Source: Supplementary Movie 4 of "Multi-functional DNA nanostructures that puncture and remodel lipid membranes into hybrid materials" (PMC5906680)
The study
The authors build small pores from six bundled DNA duplexes (about 9 nm high, 5 nm wide) carrying cholesterol anchors, add them to artificial lipid membranes, and use single-molecule fluorescence microscopy to study how they bind, move and arrange themselves. There are no cells.

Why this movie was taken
It looks at pores that are immobile in the membrane 60 min after addition. The membrane is a DOPC lipid bilayer resting on a PEG polymer cushion on glass. The pore, NP-3C, has three cholesterol anchors and is designed to carry one Alexa Fluor 647 dye, the only signal shown (white on black). Two pore concentrations were used, giving the panels labelled "low density" (left) and "high density" (right). Both are illuminated continuously, to follow photobleaching of the dye, and imaged by TIRF microscopy at 50 frames per second. The printed clock runs from 0 to 9 s. Scale bar 2 µm.

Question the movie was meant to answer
How does the brightness of individual spots behave over time under illumination, what does this suggest about how many pores each spot contains, and does it differ between the two densities?

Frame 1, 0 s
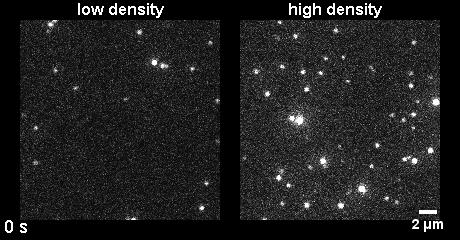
Each NP-3C pore is a bundle of six DNA duplexes held to a DOPC bilayer by three cholesterols, which insert into the hydrophobic core because the charged DNA would not stay there unaided. In fluid DOPC an anchored molecule would normally diffuse, and the PEG cushion keeps the membrane off the glass. The pores chosen here are described as immobile after 60 min, which a single frame cannot confirm. Their stillness lets bleaching serve as a counter: a dye bleaches irreversibly in one abrupt step, so a lone pore should vanish at once, while a cluster should lose brightness in several steps or, if large, an apparently smooth decay.

At the start, the low-density membrane carries roughly twenty spots across about 22 µm, mostly faint, with a few brighter ones, one of them intense. The high-density membrane holds more than twice as many, close to fifty, and several are intense and haloed among many dim spots like those at low density. Each spot is blurred by diffraction to a few hundred nanometres, far wider than a 5 nm pore, so one spot could hide many. The brightest therefore probably contain several pores, either associated or merely unresolved neighbours, though saturated display prevents counting from brightness alone.

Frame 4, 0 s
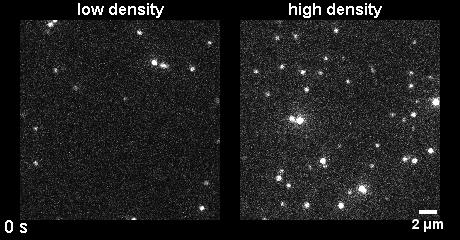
Most pores stay where they were over this fraction of a second, supporting their description as immobile: free diffusion in fluid DOPC would probably have shifted them visibly. The bright spots in both membranes keep their positions and most of their intensity, so bleaching has barely begun to deplete them, although display saturation could hide small losses.

The dim population is less steady. In the high-density membrane, two neighbouring faint spots below and to one side of an intense cluster drop out one after the other, leaving at most a trace of one. Abrupt loss fits spots with one or very few dyes, but blinking, which Alexa Fluor 647 is known to do, or a pore moving away could look the same. Other faint spots there flicker, and one appears only briefly, perhaps a blinking or still-mobile pore. At low density a few weak spots fade slightly, within the flicker. No stepwise count is possible yet.

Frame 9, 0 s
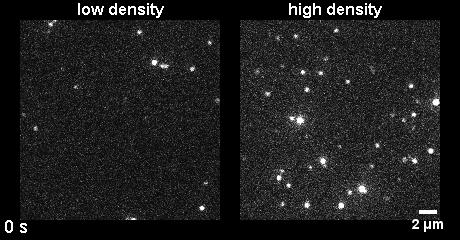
Single dyes are now starting to go dark, and the clearest losses are among the dim pores. At low density, one weak spot left of centre vanishes within a frame or two and stays absent. Another near the left edge dims and then disappears. Short, nearly complete losses suggest one or very few active dyes, so probably one or a few pores per spot, though permanence is untested in under a second.

Some losses at high density reverse. A spot in the upper middle dims to about half for three or four frames and then recovers in place, which bleaching cannot explain; blinking of Alexa Fluor 647 probably can. Two spots at upper left fade and return only faintly. Others, including one at upper right, remain dark.

The brightest spots persist, as expected if many dyes share each, but the halo of the brighter member of the central pair is already shrinking, so its saturated core hides a loss. The smaller member keeps a reduced signal after dimming, consistent with losing some of several dyes. Positions hold, so diffusion is an unlikely cause of most losses.

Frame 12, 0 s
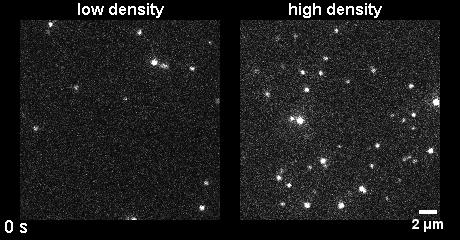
The dyes continue to drop out singly, and one large cluster now shows a partial loss. In the high-density membrane, the intense spot at lower right abruptly loses its halo and some of its intensity between consecutive frames, but its core stays bright. That suggests one or more of its several dyes went dark while others kept emitting, as expected for multiple pores within one diffraction-limited spot. Its weaker neighbour had already collapsed to a faint smear just before and stays that way, consistent with very few dyes.

Near the right edge, one spot falls between two frames to about 40% of its level and holds there, and its close neighbour stays at about half the brightness it had before. Such halving suggests two or so emitters in each. Two faint spots in the upper half brighten in place, which bleaching cannot do; recovery from blinking is likely, so these drops are not yet proven permanent.

At low density, the upper-right spot likewise falls to about half and holds, so partial losses are not confined to the crowded membrane. The brightest spots persist. Most positions hold in both membranes.

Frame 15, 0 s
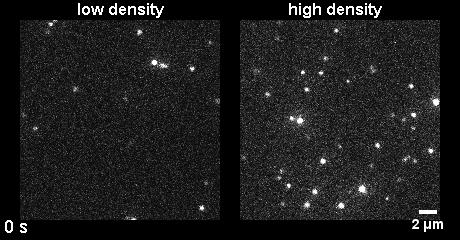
Emission from the immobile pores is now going up as well as down, so dyes are switching between bright and dark states on top of any bleaching. In the high-density membrane, a barely visible spot near the bottom brightens over two frames to match its stronger neighbours and stays bright. Since a trace was already there, recovery of dark dyes is likely, though a pore arriving cannot be excluded. The intense lower-right cluster regains its halo, so the partial loss I described earlier was at least partly reversible and should not be counted as a bleaching step.

A bright spot at lower left drops abruptly to a weak remnant, suggesting more than one emitter, while a faint one between it and the central clusters vanishes, returns and vanishes again, as blinking would. At low density, the weaker of the two lower-right spots fades to a trace within a few frames, consistent with very few dyes. The brightest spots persist in both membranes.

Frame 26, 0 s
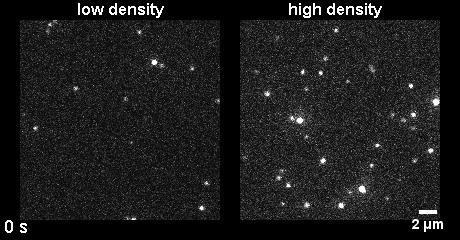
Dark dyes are still returning to emission, so blinking continues to obscure bleaching, but several spots now lose about half their signal in one drop. At low density, the weaker lower-right spot that had faded to a trace shines again at the same place, so that loss was reversible. The upper spot falls between two frames to about 60% and holds. The companion beside the brightest spot proves to be two partly resolved spots: the farther one goes dark and stays dark, while the nearer one keeps its brightness, so that loss is a neighbour switching off, not a cluster fading.

In the high-density membrane, a spot above the central pair drops to half within one frame and stays there, and a right-edge spot that had halved earlier now loses the rest, two near-equal losses that fit two dyes. A fairly bright spot near the bottom flickers, then disappears within a frame. If its brightness came from one dye, a single dark transition explains this; several dyes would have to go dark almost together, and departure of the pore is also possible. The most intense clusters persist, consistent with larger dye pools, and surviving spots hold position, supporting pore immobility.

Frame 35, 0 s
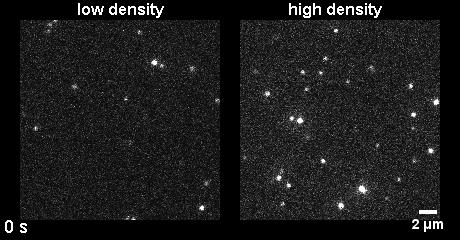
The dyes still switch reversibly, but the high-density membrane now gives a cleaner sign of spots holding different numbers of emitters. A bright spot near the right of the bottom row's left half keeps its signal almost throughout, then goes dark between consecutive frames. One dye switching off explains this most simply, so brightness short of the most intense clusters need not mean many pores. Right of centre, another spot declines over about four frames to half its level and stays there, suggesting at least two emitters or one in a weaker state, while its fainter neighbour disappears and stays absent.

The central pair's brighter member behaves differently: its core is saturated, but its halo has dwindled steadily since the start to under half its strength. A decay without visible single steps is what a large dye pool would give.

Other changes look like blinking: the spot below the central pair brightens for a few frames and fades, and one at lower left returns in place and stays bright. At low density, the weaker lower-right spot goes nearly dark and comes back near its former level, repeating its earlier behaviour. Surviving spots stay in place in both membranes. The new losses are too recent to call bleaching.

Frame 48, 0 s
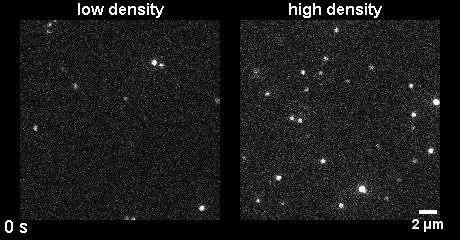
The pores in one bright spot have now lost most of their emission, good evidence for many dyes sharing a spot. In the high-density membrane, the brighter member of the central pair keeps a bright core for most of the interval while its halo goes on shrinking, then falls over about four frames until it only matches its neighbour. The halo, which is not saturated, suggests that roughly four fifths of its light is gone within 0.9 s, through a mostly smooth decay and then a steeper drop. Successive bleaching or darkening of many dyes explains this best. The bright spot near the bottom also weakens late but survives, while the intense lower-right cluster persists.

Smaller spots behave differently. One at lower left goes dark within two frames and stays absent, consistent with very few dyes. The spot below the pair brightens, then fades away again, as blinking would. A new spot near the lower-left corner could be a recovering dye or an arriving pore.

At low density, three weak spots, including the lower-right one that blinked before, go dark, one of them after an earlier drop to 60%, so in two stages. The brightest spot's companion dims and recovers. Surviving spots remain immobile.

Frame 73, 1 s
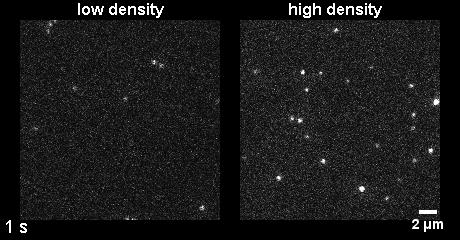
The dyes on the low-density membrane now lose emission even in the brightest spots, in ways that differ from spot to spot. The bright lower-right spot there goes dark for about two frames, returns in place and then settles at about 60% of its former level. A lone blinking dye would explain the dropout, but the new lower level points to a second emitter or a weaker state. The brightest upper spot instead fades over the second half of the interval, in a series of small drops, to roughly a third of its starting light, still somewhat brighter than its companion. That fits loss from several dyes, so multi-emitter spots probably exist at low density too.

In the high-density membrane, the bright spot near the bottom first strengthens, then disappears within two frames and stays absent, by bleaching, a long dark state or departure of the pore. A lower-left spot dips to below half for two frames and recovers, so it blinked. Three spots on the left are lost, one of them in two drops. The most intense remaining cluster loses most of its halo late but keeps a bright core, as a larger dye pool would. Surviving spots hold position, and more bright ones remain here than at low density.

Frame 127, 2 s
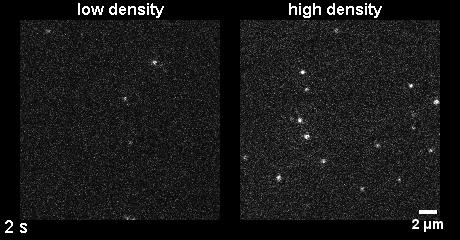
The pores in the most intense remaining high-density cluster now lose their emission in discrete drops, the clearest sign so far that several dyes share one spot. This lower-right cluster sheds its halo and falls to a compact core at the start of the interval, then half a second later drops again to roughly half of that, and holds this remnant in place. Sequential bleaching of several dyes is the likely cause, though its earlier halo recovery means some may only be dark for now. The smaller member of the central pair falls to about a third and holds, and a spot near the upper right edge, which halved last interval, halves again. The right-edge cluster weakens without vanishing. The bright spot below it dims only in the last two frames, too briefly to separate loss from blinking.

Blinking continues: the spot below the central pair brightens, fades and brightens again in place. At low density, two weak spots go dark in two near-equal drops, the lower-right spot disappears at the end, and the fainter member of the upper pair falls to a remnant just above background. About seven spots remain there and about seventeen at high density, a third of the starting number on each, so neither membrane is losing its spots more slowly.

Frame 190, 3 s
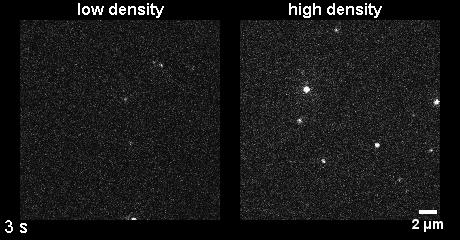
The high-density membrane still loses emitters, and the lower-right cluster now completes its staircase: its remnant halves again and then goes dark and stays dark, giving at least three separate drops since its halo was lost. Several dyes bleaching in turn explain this best, so this spot is the strongest case for several pores together. The small remnant of the central pair, the blinking spot below it, and a lower-left spot that goes dark, returns and is lost are likely bleaching candidates. The bright spot below the right-edge cluster dips and recovers several times before falling to under half, so its earlier dimming was reversible.

Other dyes recover. The dim member of the upper pair jumps to an intense, haloed spot in the last frame of the interval, just as its neighbour about 2 µm away drops nearly to background. A pore crossing that gap in one 20 ms frame would need a diffusion coefficient near 45 µm²/s, far above that of lipids in a fluid bilayer, so recovery of dark dyes or a brighter dye state is more likely. A spot right of centre also returns to nearly its starting brightness.

At low density, the brightest upper spot goes fully dark for about six frames and returns, then weakens, and a spot at the bottom edge brightens. About a quarter of the starting spots now remain lit on each membrane.

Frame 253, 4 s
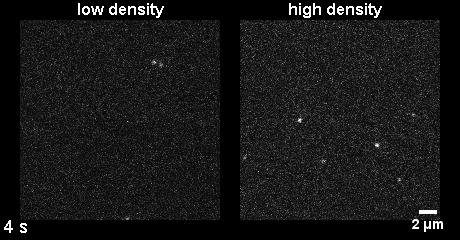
The brightest high-density spots have now lost their halos, and what remains are a few modest emitters. The spot that had flared falls back to its former level within one frame, so the flare lasted only about 20 ms; it then flickers irregularly, often near background and sometimes briefly bright. With no stable levels, it cannot be counted, and the flare is a poor guide to pore number. The right-edge cluster goes dark early and stays dark, as does the weaker spot below it. The top spot, which had halved earlier, lasts until late and then vanishes in one drop, so two emitters fit it, though its loss is too recent to call bleaching.

Two moderately bright high-density spots persist in place, both with brief partial dips. A faint left-edge spot also persists; it has held the same low brightness since the start, as one long-lived dye would.

At low density, the two central weak spots are lost, each in one drop, and the brighter of the two spots at the bottom edge goes dark, leaving its steady fainter neighbour. The upper pair survives, its left member now brighter. Roughly seven spots remain at high density against four at low, close to the starting ratio, so slower depletion at high density is still unproven.

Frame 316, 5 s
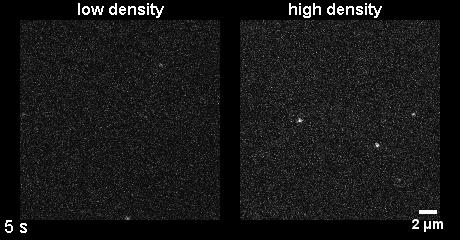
Most dyes have now bleached or gone dark, leaving a few emitters that behave like single dyes or very small groups. At low density, the brighter left member of the upper pair holds its signal for most of the interval, then goes dark within a frame and stays absent, while its faint companion remains. One dye switching off is the simplest explanation for this last step, though the loss is too recent to call bleaching.

At high density, the spot below and between the two brightest ones strengthens briefly, then falls to near background within a frame. The left-edge spot, steady since the start, is lost at almost the same moment in one clean drop, as a single bleaching dye would be. A faint upper spot comes and goes in place, so blinking continues. The two brightest spots stay fixed, with only flicker and no lasting step, which fits long-lived dyes but cannot give their number. A dim spot at lower right, about 4 µm from where the intense cluster was, keeps a constant low signal, as one unbleached dye would.

About four clear spots remain at high density against two at low, still near the starting ratio, so surviving-spot counts reveal no clear density effect on depletion.

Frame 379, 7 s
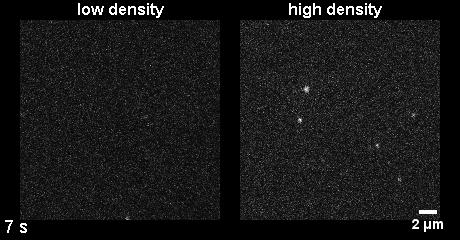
The high-density pores are regaining emission through reversible switching rather than simply depleting. A spot above the steady left one, the upper spot that came and went before, flickers weakly, brightens strongly in place, dims, then becomes the brightest in the field. Returning dyes or a brighter state of one dye explain this best, so darkness in this spot has been at least partly reversible. A newly arriving pore is less likely given the fixed position.

The right-of-centre spot drops to about half for four frames, recovers fully, then drops to the same lower level and stays there. Two levels that recur could mean two dyes, one of them blinking, or one dye with a weaker state. It has visited these same two levels before. The left spot and the dim lower-right spot barely change.

At low density, the last upper spot goes dark late, leaving clearly only the steady bottom-edge one. Five spots remain at high density, but with so few, and recovery contributing, this is weak evidence for a density effect.

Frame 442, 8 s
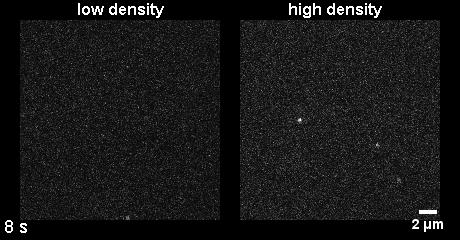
The last emitting dyes on the high-density membrane keep switching between bright and dark states, and the upper spot shows this most. It fades nearly to background, flares for about three frames to an intense, haloed spot at the same place, then goes fully dark for about 0.2 s. It returns at moderate brightness, flickers, and is dark again at the end. Several dark dyes would have to come on and go off almost together to make such a flare, so a brief brighter state of one dye or a close group is at least as likely, and the flare is weak evidence for many pores.

The weak spot near the upper right edge, which has come down through several lower levels since the start, loses its last signal in the first part of the interval and stays absent. Stepwise bleaching of several dyes fits, though a long dark state would look the same. The steady left spot still shows no lasting step here. The right-of-centre spot and the dim lower-right spot only flicker, and all survivors hold position.

At low density, the bottom-edge spot remains steady. The brightest former upper spot flashes for about one frame after some 2 s of darkness, so at least one dye there was dark rather than bleached. Three survivors against one cannot establish a density effect.

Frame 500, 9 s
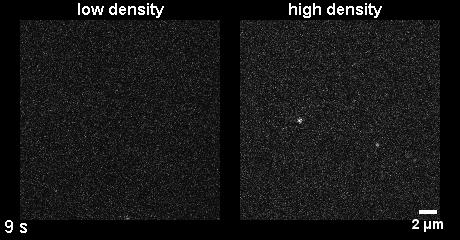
The remaining high-density dyes still switch reversibly, so even at the end darkness does not prove bleaching. The upper spot returns in place, stays lit for almost a second, then is dark in the very last frame. A spot at the right edge flares abruptly, drops out after less than 0.2 s, then returns at a weaker, flickering level. It lies exactly where the bright spot that halved in the first quarter second went dark at 1 s, not where the upper right-edge spot was lost at 8 s. A dye there probably sat in a dark state for about 7 s, although a pore arriving at the same site is possible. The steady left spot dips sharply and recovers within a few frames, as a blinking dye would. The dim lower-right spot, constant since the start, goes dark in one drop near the end, too recently to call bleaching but just as a single dye should look.

At low density, the bottom-edge spot keeps its level to the end apart from one dark gap of three frames, so it too blinks. Overall, most emission is lost within 9 s at both densities. Some bright clusters lost signal in parts, suggesting several dyes, but blinking limits the pore count and leaves any density difference in depletion unproven.

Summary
NP-3C pores, DNA bundles held in a DOPC bilayer by three cholesterols, report their presence through one Alexa Fluor 647 dye each. Under continuous illumination the dyes go dark, reversibly by blinking or permanently by bleaching. At 0 s the low-density membrane showed about twenty spots and the high-density membrane about fifty, including several intense, haloed ones. Within the first second weak spots dropped out abruptly, some returned in place, and the brightest member of the central high-density pair decayed almost smoothly to about a fifth of its light. The lower-right cluster then fell in successive drops and was dark by 3 s. By 4 s about seven spots remained at high density and four at low. Recoveries continued: one spot flared at 3 s and 7 s, and another came back after about 7 s of darkness. By the end only a few emitters persisted. Surviving spots kept their positions to within a few tens of nanometres, supporting the pores' description as immobile; in the authors' movie of freshly added pores, spots move visibly between frames.

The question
Partly answered. At both densities many spots disappear in one drop, fitting one dye and so probably one pore, while roughly a third pass through one or more intermediate levels, often near half the starting signal, fitting two or a few. Partial losses are therefore not special to the high-density membrane. A few spots are clearly larger: the central high-density spot (smooth decay, its residue still lit at 9 s), the lower-right cluster (at least three drops between 1 and 3 s), and the brightest low-density spot. Very bright spots are more numerous at high density, but so are all spots, so a difference in cluster size is not established. Depletion does not differ clearly: about 60% of spots are lit at 1 s on both membranes, about a third at 2 s and 15 to 25% at 4 s. Spots that vanish in one drop differ severalfold in brightness, so brightness is not a pore count, and blinking, weaker dye states and display saturation limit step counting.

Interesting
First, dim spots that bleach in one drop stay as fixed as bright ones. Clustering may therefore be unnecessary for immobility; pores could be pinned at cushion gaps or bilayer defects. I am fairly sure of the observation, not the cause. Varying the PEG cushion, alongside lipid FRAP, would test it.

Second, fifty spots across roughly 22 × 22 µm should give less than one chance pair within 0.3 µm, and twenty about a tenth of one. The many spots with intermediate levels, at low density too, thus probably reflect association, shared pinning sites or aggregates formed before binding, unless a weaker dye state mimics a second dye. Cholesterol tags are known to make DNA nanostructures aggregate [PMC6868430]. Pores labelled in two colours, mixed before or after addition, could separate these.

Third, dark dyes recover strongly. The right-of-centre spot is bright at 0 s, half as bright at 1 s, bright at 4 s and half as bright at 9 s, and a right-edge spot returns within about 20 nm of its old position after 7 s. Reversible dye photochemistry is likely; Alexa Fluor 647 has a long-lived dark state in thiol buffers [PMC9921631], though this movie's buffer is not known to me. Changing the redox and oxygen-scavenging buffer, or using a less blinking dye, would test it.

